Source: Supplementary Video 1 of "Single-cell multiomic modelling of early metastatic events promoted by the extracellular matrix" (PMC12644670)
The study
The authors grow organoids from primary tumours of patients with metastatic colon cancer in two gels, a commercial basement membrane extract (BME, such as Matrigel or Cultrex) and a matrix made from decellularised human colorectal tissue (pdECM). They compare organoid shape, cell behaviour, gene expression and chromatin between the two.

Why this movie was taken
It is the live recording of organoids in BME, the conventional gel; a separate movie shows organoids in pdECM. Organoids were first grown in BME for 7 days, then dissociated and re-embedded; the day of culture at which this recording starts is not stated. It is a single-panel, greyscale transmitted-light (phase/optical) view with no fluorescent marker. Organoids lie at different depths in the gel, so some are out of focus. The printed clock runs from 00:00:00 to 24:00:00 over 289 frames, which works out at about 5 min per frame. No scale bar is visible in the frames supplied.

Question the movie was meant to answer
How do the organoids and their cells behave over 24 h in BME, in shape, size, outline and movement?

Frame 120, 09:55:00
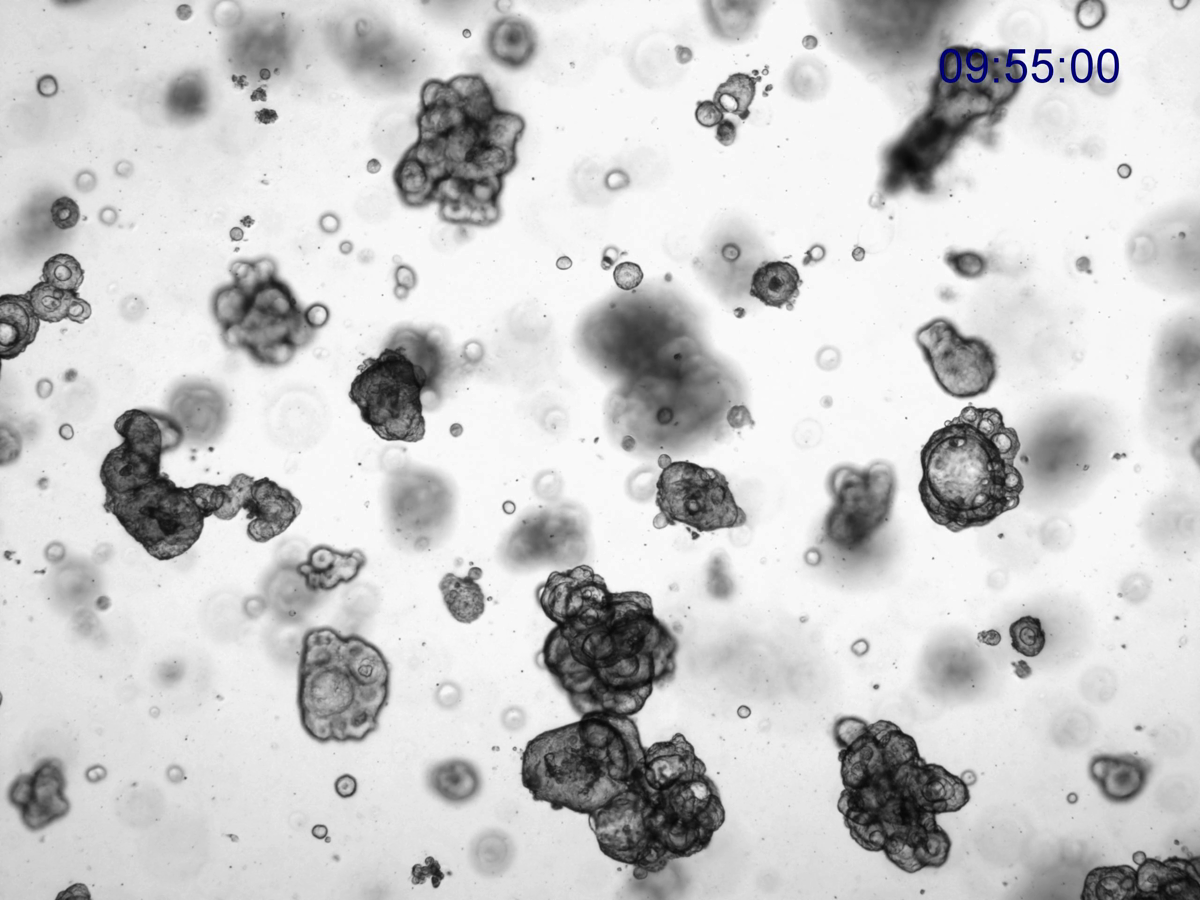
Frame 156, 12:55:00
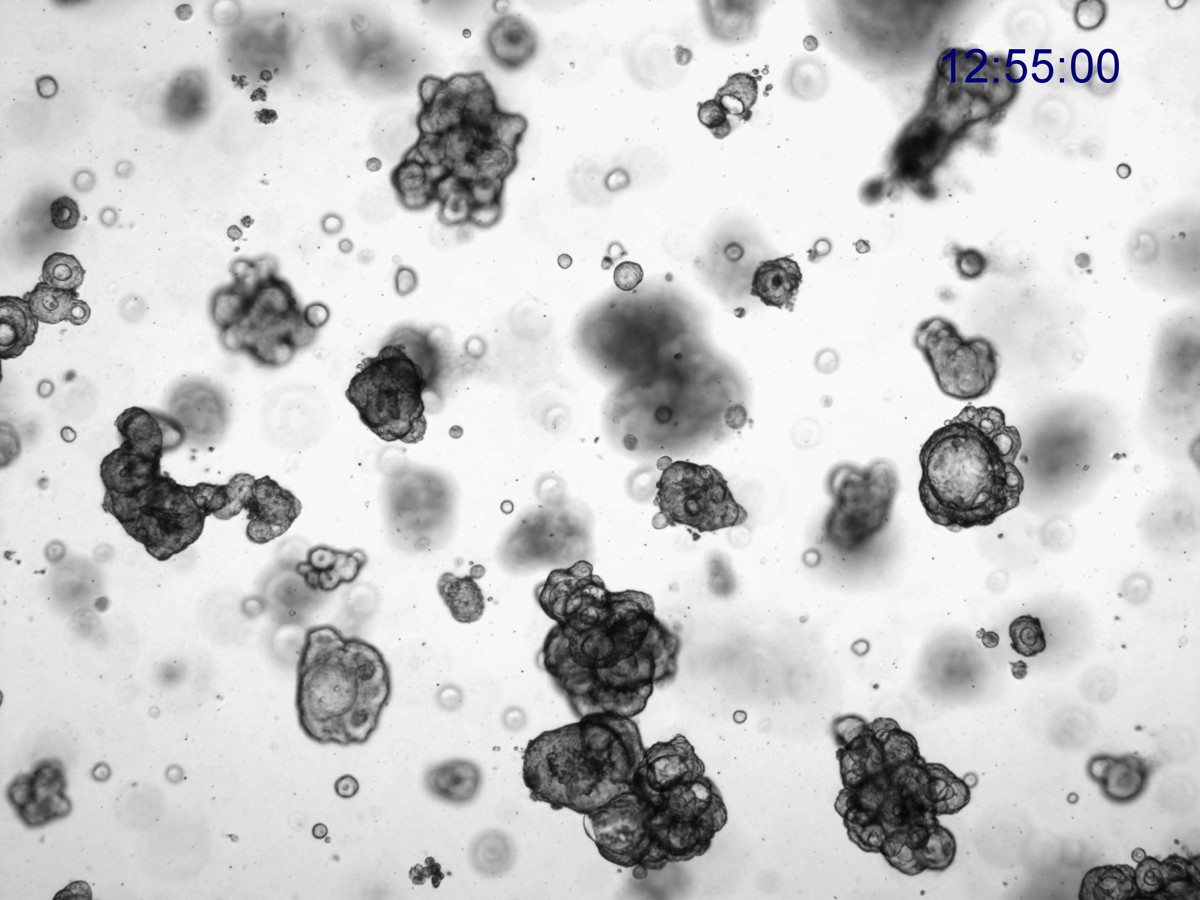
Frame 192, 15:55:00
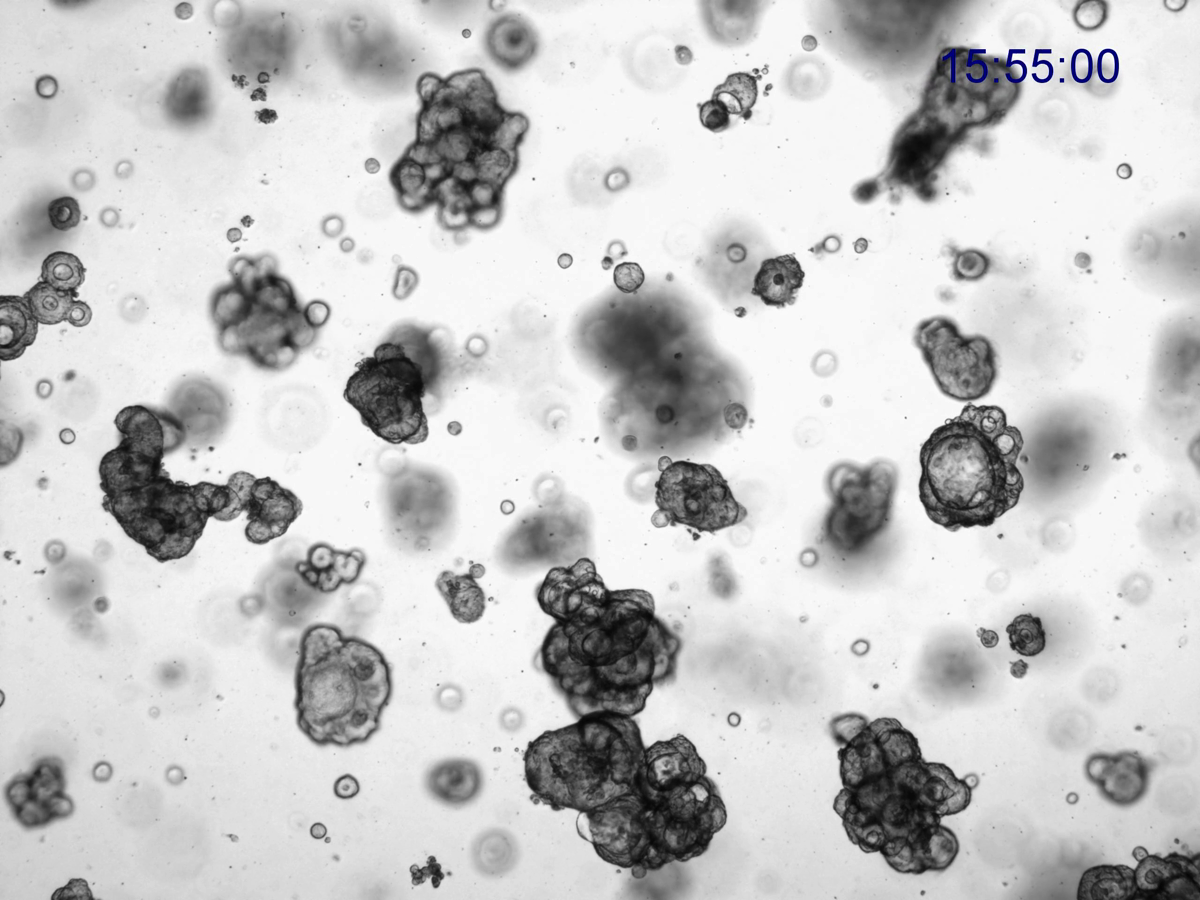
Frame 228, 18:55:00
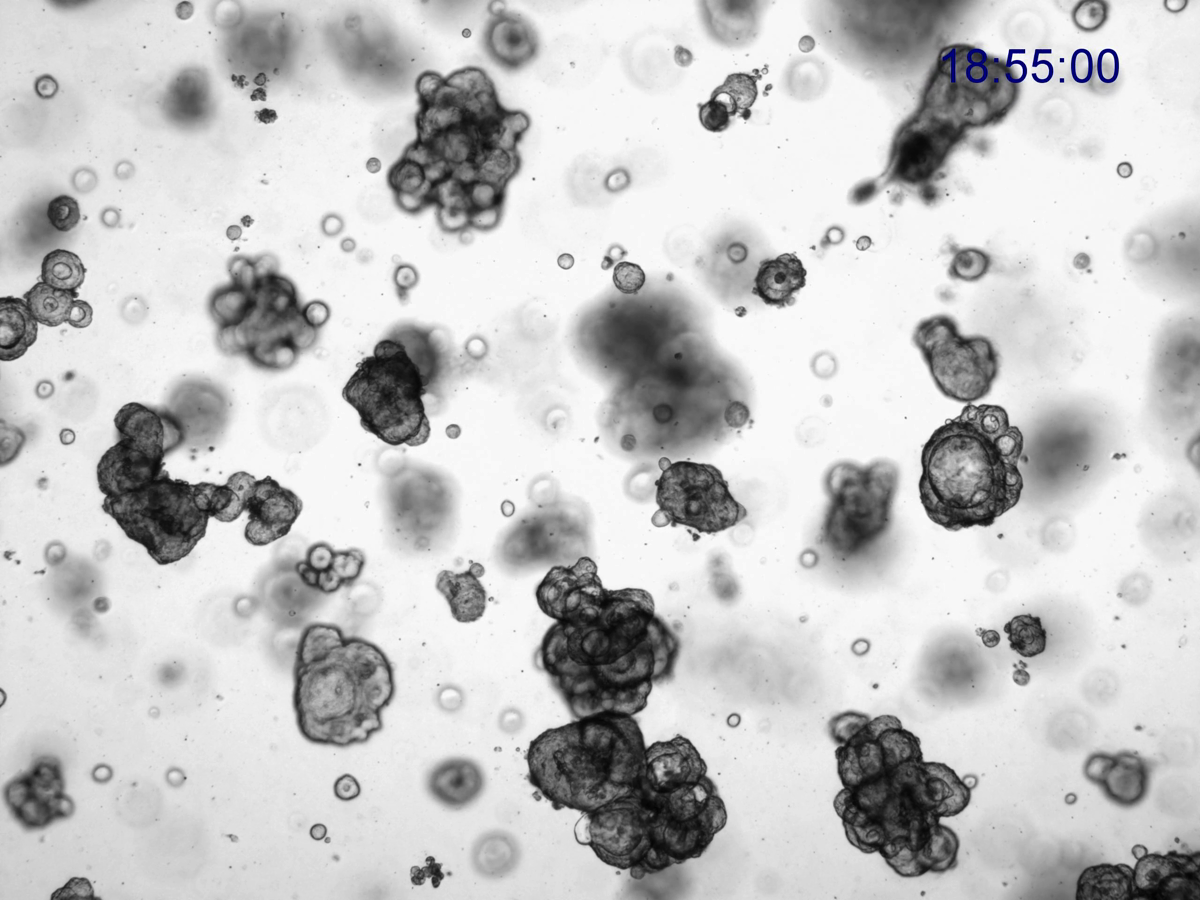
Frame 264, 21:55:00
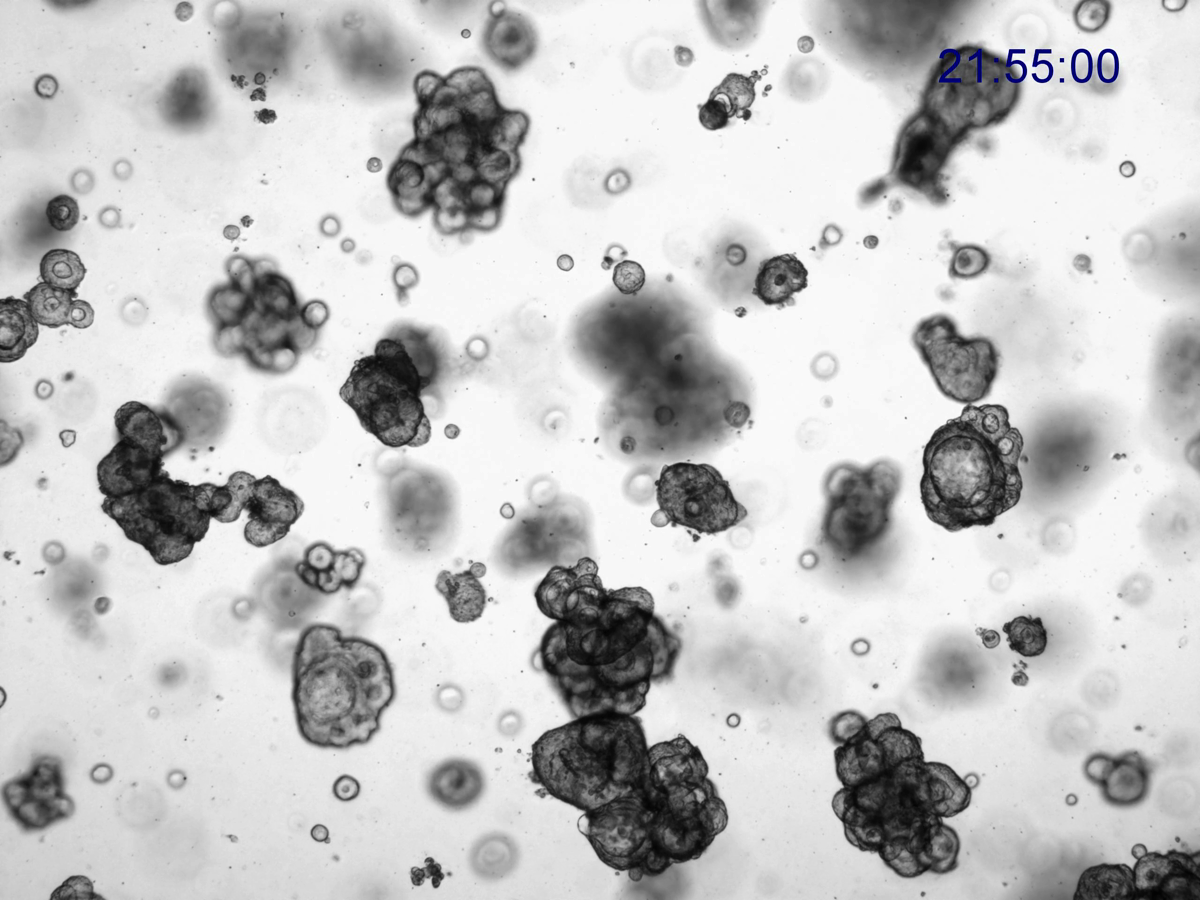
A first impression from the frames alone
One pole tapers and pushes out a tethered bud that neither escapes nor is fully taken back. Seen: from about 08:55 the dark end extends a blunt process. By 10:55 it is a knob on a neck, which is thin by 18:55 and shorter by 21:55. Other bulges on the same end appear and are drawn in, and the organoid as a whole becomes more tapered. Protrusion is concentrated at this pole, unlike the rounded lobing of most organoids in BME. Inference: this could be an abortive collective protrusion held by cell-cell junctions, a traction-generated tether, or extrusion of dying cells from a dense end. Any of these would be an exception to the apparently non-invasive behaviour in this gel.

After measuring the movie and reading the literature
Tumour organoid grows, then partly shortens, stalked bud
In a gel that is supposed to keep these colon-tumour organoids non-invasive, one organoid of about 25 pushed out a small stalked clump from its dark end over about nine hours and then lost about a fifth of that advance without releasing the clump; why it did so was not tested.

The tests that would settle what this bud is, viability, cell contacts and 3D shape, cannot be run on a single transmitted-light view. The one mechanical test that could be run, movement of objects in the gel on all sides, did not support a general pull.

What is seen is clear. One organoid, of about 25 in focus in one movie, has a dense, dark lower pole. For eight hours this pole creeps outward and bulges come and go on it. From about 08:55 a blunt process leaves it; by 10:55 a knob has parted from the body by a paler neck. Along a fixed axis the tip moves from 38 to 87 px, peaking at 17:50, and ends at 76 px. The knob never detaches, and three other bulges at that end shrink back. So the first reader's description holds. The late shortening is less secure than the outgrowth because the bud defocuses and fades at the same time.

What causes it is open. The first reader suggested a tethered collective protrusion, a traction tether, or extrusion of dying cells. I favour attached cells moving or being pushed out together, at about even odds. Dying cells leaving a dense pole remain a real rival, though thirteen hours of attachment without fragmentation speaks somewhat against it.

Objects in the gel gave a mixed answer. To the lower left, a ring, cyst, debris, cell and two dots move toward the pole from the first hours, some by more than 15 px, in a direction pointing at it. I first took this as traction. An automatic scan of 284 tracks weakens that. By 09:05 four of six moving tracers near the pole point to it, and one moves away. By 19:05 it is six toward and five away of fifteen, the latter mostly on the upper left. Such clustering somewhere in the field is expected by chance more often than not (P 0.59), although at the chosen pole it is unusual (P 0.007). Local gel flow, softening or migration of the neighbours fits as well. The movement also begins before the bud.

None of the other three movies shows the same form, but two have daily frames only and there is no second BME movie at this rate. The paper says invasive behaviour was not observed in BME and illustrates protrusions only in pdECM; Figs 1 and 2 and the supplementary legends do not mention this organoid. Extending and retracting protrusions are known in breast cancer spheroids, and minority protrusive or motile organoids in Matrigel in neuroblastoma and chick gut. This is one new example of a known kind, with its mechanism untested.

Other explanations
1. Extrusion of dying or dead cells from a dense pole (about 25%). For: very dark pole, ragged late margin, bud pales to grey 115. Against: attached about 13 h, elongates, no fragmentation seen. Not excluded without a viability marker.
2. Ordinary lobing, or cell circulation inside the organoid pushing lobes out (about 15%). For: lobing is common in this field and bulges cycle. Against: other lobes are round and broad-based.
3. Rotation, tilt or focus change (about 10% for the extension; a larger share of the late shortening). For: out of focus, upper body shifts about 12 px, contrast falls. Against: a neck opens between bud and body at frames 128-150 while the tip advances into empty gel.
4. For the moving neighbours: one-directional local flow of gel, softening or degradation, or migration of the neighbours themselves. A check (toward on the lower left, away on the upper left) fits local flow or shear at least as well as a pull.
5. Fusion with the ring-shaped neighbour: bud and ring overlap at frames 124-132, then separate; they probably lay at different depths.

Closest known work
Nearest: PMC13768457 (passages opened): MDA-MB-231 breast spheroids in BME-based invasion gels; exploratory protrusions extend, retract and merge, and tracked landmarks move toward the spheroid, earlier where protrusions appear earlier. Same: extending and retracting protrusions. Differs: mesenchymal line, long-range inward matrix movement shown in 58 spheroids (29 per condition) and lasting invasion; here matrix pull is not established.
PMC7916632 (passages opened): neuroblastoma PDX organoids in Matrigel; collective strands, single-direction "elongated" organoids, and a few with transient cellular protrusions. Same: minority protrusive organoids in Matrigel. Differs: tumour type.
PMC6514079 (passages opened): chick intestinal organoids in Matrigel; about 1 in 10 migrate, most of the rest rotate, some fuse. Differs: normal tissue; no tethered bud in passages read.
PMC10605924 and PMC8070162 (search abstracts only): protrusions through, and force on, basement membranes.
Left as new: one thin-necked, partly shortened bud on one human colorectal cancer organoid in BME.

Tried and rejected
A general pull of gel toward the pole: suggested by six hand-picked, one-sided tracers (about four independent, pole point and controls chosen after the motion was noticed). Not upheld by the all-sides grid scan with random-direction null.
Dot B nearest the bud peaks at 7.0 px (frame 182) and falls to 1.9 px, but this starts before the tip's peak (frame 215), and the single cell keeps moving in to 22.4 px, so gel relaxation in step with the bud is not shown.
A dot right of the pole could not be tracked reliably; in a check a tracer there moved 1.4 px by frame 110 and 5.3 px toward the pole by frame 230.
The earlier test around each large organoid gave small means but single-object maxima up to about 17 px elsewhere.
Method failures: connected-mask tip jumped when the neck paled, replaced by axis profiles (neck widths before frame 150 not meaningful). Rounded template updates missed visible motion, replaced by sub-pixel tracking. One control was an outlier (6.1-8.5 px).
No match found for this behaviour in colorectal organoids in BME (searches; openly licensed abstracts only).

